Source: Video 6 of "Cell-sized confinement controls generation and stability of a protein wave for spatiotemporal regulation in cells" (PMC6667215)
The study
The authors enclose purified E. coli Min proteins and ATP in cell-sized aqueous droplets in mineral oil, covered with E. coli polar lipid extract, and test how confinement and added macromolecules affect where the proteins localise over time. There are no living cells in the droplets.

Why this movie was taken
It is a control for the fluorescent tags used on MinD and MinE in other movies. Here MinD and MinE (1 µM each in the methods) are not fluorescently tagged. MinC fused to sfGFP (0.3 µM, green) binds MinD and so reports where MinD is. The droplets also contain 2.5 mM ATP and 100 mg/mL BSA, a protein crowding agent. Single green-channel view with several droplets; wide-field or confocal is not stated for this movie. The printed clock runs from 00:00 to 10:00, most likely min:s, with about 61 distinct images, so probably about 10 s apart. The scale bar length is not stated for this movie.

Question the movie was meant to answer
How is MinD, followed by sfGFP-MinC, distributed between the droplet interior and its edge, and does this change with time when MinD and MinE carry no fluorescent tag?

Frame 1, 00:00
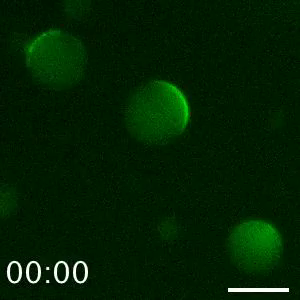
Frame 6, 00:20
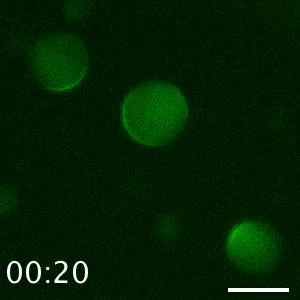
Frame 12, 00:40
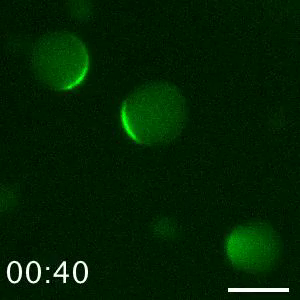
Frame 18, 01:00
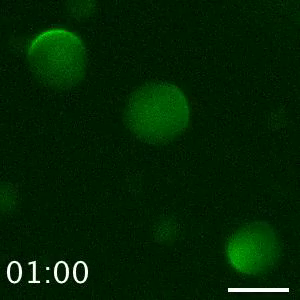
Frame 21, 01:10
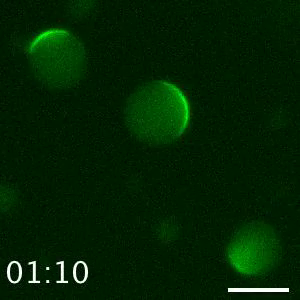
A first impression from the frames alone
Apparent side-to-side oscillation turns gradually into clockwise rotation, as if the wave axis precesses. Seen: sfGFP-MinC alternates between two opposite sides at first. The kymograph bands start nearly upright and lean progressively from about 04:50, and by 08:30-10:00 MinD passes through every quarter in view. The lean grows over several cycles instead of appearing in one step, and the period changes only slightly. Established: droplets can host standing or travelling Min waves. Inference: a rotating wave whose axis slowly tilts toward the line of sight fits the gradual lean and the unequal brightness of early crossings better than an abrupt standing-to-travelling switch. A slow mode transition is still possible. Early two-sided switching may therefore be misread as standing oscillation in single-plane movies.

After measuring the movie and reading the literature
False side-to-side flip: a rotating Min wave
In two of two usable droplets of this movie, protein that seems to jump between opposite sides is already travelling round the sphere over its top and bottom, and the circling then slowly becomes visible in the image plane, probably because the rotation axis turns.

Two things come first. No z-stack exists, so the direct test of a three-dimensional axis cannot be run. And the fit that leaves out-of-plane motion free did not show a pure tilt. I am therefore confident of early rotation and only moderately confident of axis drift.

MinD, reported by sfGFP-MinC, first seems to hop between opposite sides and later circles the rim, in 2 of 2 usable droplets. In the central one the rim loop opens from a line (-0.02) to a broad clockwise ellipse (-0.70) over about seven cycles. The top-left one goes from weakly counter-clockwise (+0.25), through a line, to clockwise (about -0.7), in about two cycles.

A standing wave and a rotating wave seen edge-on look alike on the rim but not in the interior. In a standing wave MinD leaves one pole, floods the cytosol and rebinds opposite, so the centre brightens twice per cycle, equally. A rotating patch sweeps over one cap and returns over the other, with unequal blur. The paper's movies give three standing controls. In 3 of 3 the once-per-cycle signal flips by about 180 degrees mid-droplet and nearly vanishes there; in 2 of 2 droplets here it advances smoothly from pole to pole. A bright streak crosses one way and a dim one returns, and centre and rim lack the anticorrelation produced by cytosolic exchange. The early phase is rotation.

Why the loop opens is less certain. Centre harmonics fall as it opens, and a free-axis rotation fits the central droplet (84 to 148 degrees). By contrast, the one mode switch available, in Video 9, takes about one cycle. Against this, freeing the out-of-plane amplitude improves the fit and suggests a flattened loop becoming rounder; total intensity modulation does not fall late; the top-left fits failed, with standing-plus-pulsing scoring best. No sustained opening appears in two rotating droplets of Video 3, and only a weak late change in Video 9. What moves the axis is untested; the node lines turn in opposite directions, which excludes a shared roll but not individual ones.

The paper shows this field for 100 s as a tag control and describes pole-to-pole turning into travelling as a mode transition. The nearest paper opened, PMC9177070, reports the same order as mode selection; PMC6823393 reports circling that changes direction. What remains new is that, in two droplets, the apparent oscillation is rotation, and that interior phase tells the two apart. Two relevant papers could not be read. A fast z-stack would settle the drift.

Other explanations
1. Elliptical 3D rotation becoming rounder, with or without tilt; includes a slow mode change from partly standing to fully rotating, about 30%. For: the free-z fit above. Against: centre harmonics fall in both droplets; the single mode switch available (Video 9) takes about one cycle (+0.18 to -0.85 between 1015 and 1065 s). Not excluded.

2. Pure in-plane standing wave early, later travelling, about 4%. For: Fig 9 shows this order; standing waves are real in 3 of 3 control phases. Against: interior sweep, quadrature, cost 9333 and 9568 in the two droplets.

3. In-plane standing wave plus whole-droplet pulsing in quadrature, about 4%. For: close for the central droplet (3511) and the best of four models for the top-left (4059). Against: fitted values are degenerate; pulsing in Video 9 makes centre and rim anticorrelated and nearly conserves the total, the opposite of what is seen.

4. Rolling of the droplet, about 25% as the cause if the axis does drift. For: droplets jitter by about a pixel and no surface marker exists. Against a common roll only: node lines turn in opposite directions, 17 to 56 deg and about 135 to 33 deg.

5. Focus drift, bleaching, saturation or repeated frames, under 2%: they cannot make a signed phase sweep.

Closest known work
Nearest: PMC9177070 (Sci Adv 2022, opened in passages): same droplet system, MinD followed with msfGFP-MinC; standing waves become travelling after about four oscillations at 1 µM MinE. Same: two-sided pattern becoming rotation. Left as new: in these two droplets the two-sided phase is not standing, shown by the interior phase, and the opening is gradual.
PMC6823393 (Nat Commun 2019, opened in passages): liposomes with mode switches and 'circling waves that change directionality'. Same: apparent reversal, as in the top-left droplet. Left as new: reversal passing through a line-like phase with a sweep over the caps.
PMC7842281 (Bio-protocol 2020, opened): classifies standing and travelling from where MinD appears over about 5 min; no plane ambiguity stated in the part read.
PMC5217063 (eLife 2016, opened in passages): chambers; suggests oscillations in vitro are truncated spirals; a geometric origin.
PMC13116265 (opened by keyword only): nothing relevant returned.
Litschel 2018 and Zieske 2016 were not found in the open collection and not read, so priority is not secure.

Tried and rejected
Total disc intensity as a linear height measure: rejected, its F1 rises late. Whole-movie fits of the top-left droplet: not trustworthy, so only its harmonics and chord phases are used. A common roll: not supported. General mislabelling of standing waves in the paper: rejected, 3 of 3 tested are real. Bottom-right droplet: no sharp rim, apparently focused on a cap; steady counter-clockwise circling with a longer period, cannot test the claim. The large droplet in Video 3 follows another pattern and was not used.

